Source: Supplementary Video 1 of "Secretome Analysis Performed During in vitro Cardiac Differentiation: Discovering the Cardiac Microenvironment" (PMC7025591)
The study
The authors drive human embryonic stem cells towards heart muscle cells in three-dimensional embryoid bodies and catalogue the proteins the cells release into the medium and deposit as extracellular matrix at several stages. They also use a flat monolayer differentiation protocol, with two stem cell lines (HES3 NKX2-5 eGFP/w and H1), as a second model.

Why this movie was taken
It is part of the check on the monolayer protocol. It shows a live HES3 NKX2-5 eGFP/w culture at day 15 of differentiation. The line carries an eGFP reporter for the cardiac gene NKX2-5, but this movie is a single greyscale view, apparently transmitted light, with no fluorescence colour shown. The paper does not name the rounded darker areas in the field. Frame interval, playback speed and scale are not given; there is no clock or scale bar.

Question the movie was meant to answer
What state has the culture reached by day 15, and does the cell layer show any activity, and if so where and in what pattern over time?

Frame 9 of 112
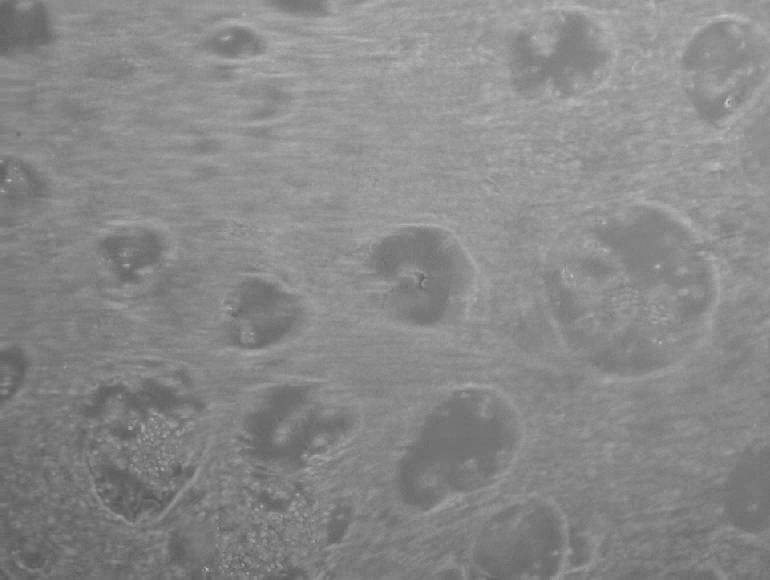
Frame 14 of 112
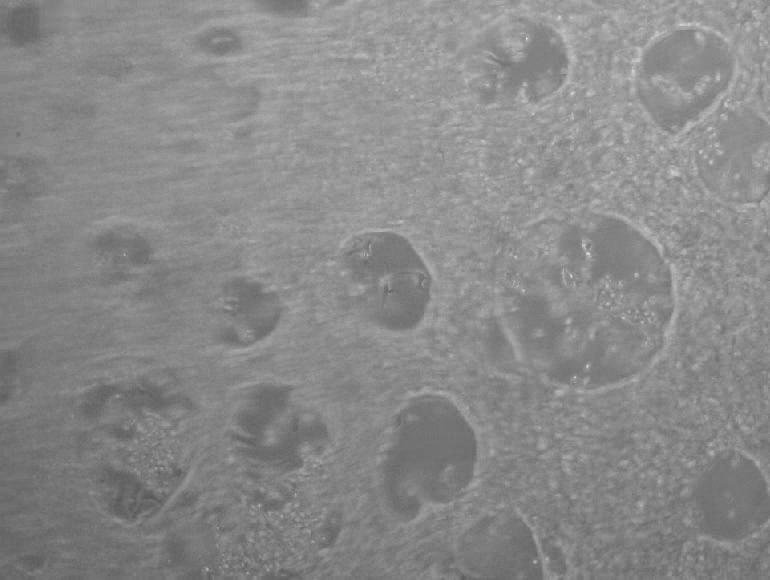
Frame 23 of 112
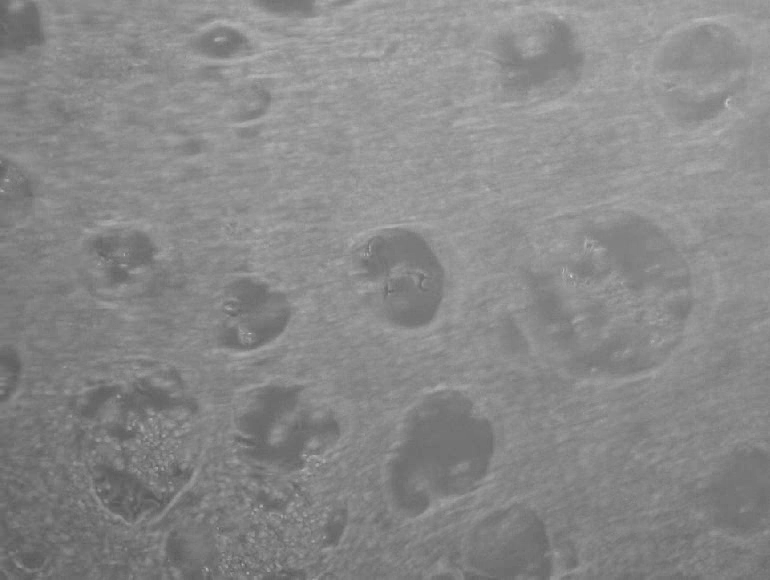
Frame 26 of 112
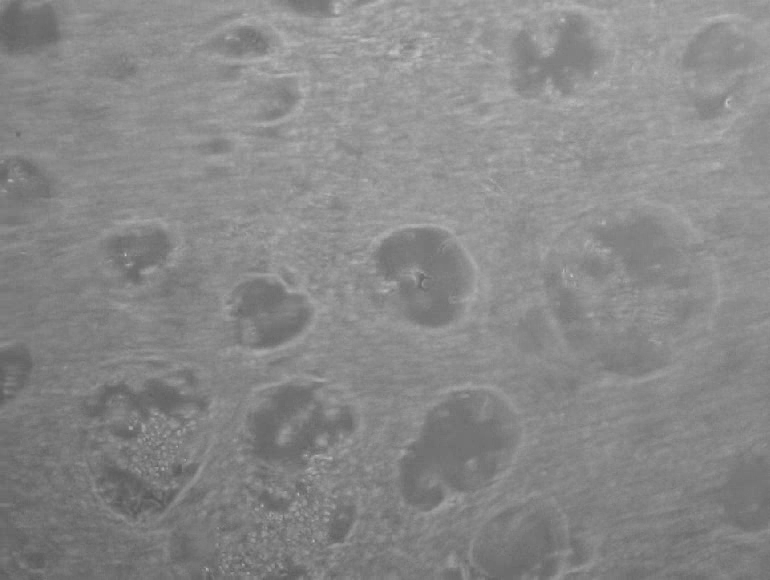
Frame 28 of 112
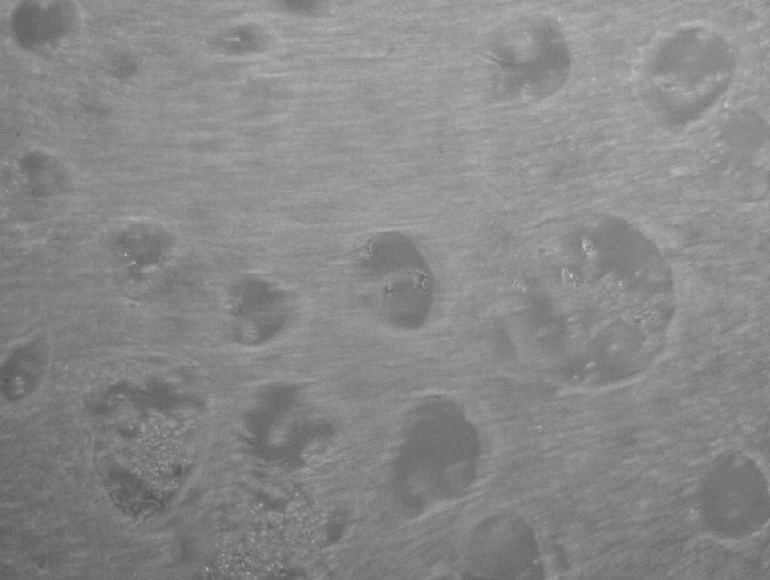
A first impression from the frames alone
The fast return overshoots the pre-surge position, then the sheet creeps back: the leftmost point may not be rest. Seen: the right-hand sheet surges right (frames 9, 40, 71, 88), returns quickly, and comes to its furthest left (frames 14-19, 31, 63, 79, 106). It then creeps right through nearly half its travel (31 to 38, 63 to 70, 79 to 85, 106 to 111) before the next surge. The return therefore carries the tissue well past where it was when the surge began. Established: simple relaxation should bring tissue back towards its pre-contraction position and is usually slower than the upstroke. Inference: the return may be partly active, with cells towards or beyond the left contracting later and hauling the sheet past neutral, and the creep being their slow relaxation. Alternatives are viscoelastic or inertial overshoot, or a slow weak pull on the right before the main contraction. This would also explain why the layer has no shared rest, unlike the companion H1 culture.

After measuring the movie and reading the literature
Beating sheet springs past pre-beat position, then drifts
In one fast-beating sheet of stem-cell-derived heart cells, the tissue returns beyond where it stood just before each beat and then drifts slowly back; the motion sweeps from right to left, but whether later-contracting cells actively pull it back is untested.

Active pull cannot be tested here: there is no calcium, voltage or force record and no pause to reveal rest. What can be tested is the motion, and the first reader saw it correctly.

The file repeats 42 separate exposures to fill 112 frames, about 5.6 per beat, but beating is regular and the exposures fold into one smooth loop. Right and central tissue creeps rightward through 35-48% of its travel, surges to 26-40 px, and returns through its pre-surge position at 69-100% of its top return speed, ending 13-16 px further left. This happened at 12 of 12 landmarks in 6 of 6 beats that could be scored, all in one culture. Blur does not create it, and bare cell texture shows the same creep.

The motion sweeps from right to left: peaks and leftmost points come later on the left. During the return, every span measured becomes shorter than before the surge, the left-to-centre one by about 8%. The first half of the creep matches that span lengthening again; the second half is mostly translation set from outside it. This fits a picture in which later cells on the left shorten, then relax.

Several results hold that picture back. A single waveform with only a delay reproduces the shortening almost exactly (-22.9 px against -22.1), so shortening restates the delay rather than showing force. Late creep is not consistently led from the left and is smallest at lower left. The creep is straight on the right and accelerates on the left, which is not how simple relaxation looks. A weak early pull from the right, or passive recoil interrupted by the next beat, remain open.

The H1 culture, with a long true rest, gives a partial parallel. Right-hand marks go left and then right of rest in 5 of 5 beats, but along a curved loop that stays to one side vertically, so they do not pass through rest; the upper hole rim hardly goes left first; and there is no slow pre-surge creep.

'Overshoot' is therefore safe only as 'past the pre-surge position', which is itself moving. The source paper reports beating alone in everything viewed. The nearest work opened already describes spreading contraction and relaxation, with suggested passive stretch, in such sheets, and the baseline problem at high rates is known. I judge this a well-measured new example of a known kind, useful mainly as a caution against taking the leftmost frame, or the pre-beat frame, as rest.

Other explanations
1. Slow weak pull from the right, off field, before the main contraction: about 0.25. For: near-linear creep; lower row still stretches in late creep (lowleft-kidney +3.4 px). Against: upper and middle spans stop stretching after phase 0.2 and bare left patches move as much as the right (9-10 against 7.5-8.5 px).
2. Passive elastic or viscoelastic recoil, with the next beat interrupting recovery: about 0.2. For: H1's tail decays; pre-surge position is not a proven rest, so passing it needs no active overshoot; the lag-only model reproduces span changes. Against: creep does not decelerate.
3. Inertial overshoot: under 0.02. Thin wet tissue is overdamped (established knowledge) and no ringing appears.
4. Sampling, repeat or blur artefact: under 0.03. Against: 6 of 6 beats, blur test and bare-texture check.

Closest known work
Nearest, PMC7511828 (opened, passages read): hiPSC heart-cell sheets, motion vectors with field potentials. Same: spreading contraction and relaxation, fast and slow relaxation phases, suggestion that a central region is passively stretched. Differs: speeds rather than signed position relative to the pre-beat point; slow phase ascribed to calcium extrusion. What is left as new: only the measured example of return past the pre-surge position followed by creep.
PMC10716988 (opened, passages): early wall shortens, then rebound stretch, with delayed walls; whole heart.
PMC5805275 MUSCLEMOTION (opened, passages): high-frequency contraction might complicate baseline detection; covers the practical caution here.
PMC6895104 (opened, passages): beating cells lack stationary reference frames; maps propagation.
PMC13492994 (opened, passages): strain asynchrony metrics in microbundles.
PMC4637066, PMC3602082: search openings only; electromechanical models.

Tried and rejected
Span shortening as independent evidence of active pull: rejected, because a lag-only waveform reproduces it. 'Left leads late creep' as evidence against a right pull: dropped as a general claim, because the landmarks are mixed. H1 as passing back through rest: corrected to a loop. Dense chained tracking: failed closure. Clipped 'heart' and 'lowright' boxes: redone. Fold on file frames: rejected for exposure index. H1 period fold: unreliable and unused. H1 blurred matches that jumped (e.g. frame 139 spot; frames 102 and 139 lower left): not counted. Exponential fit of creep: not pursued, since it is straight or accelerating.

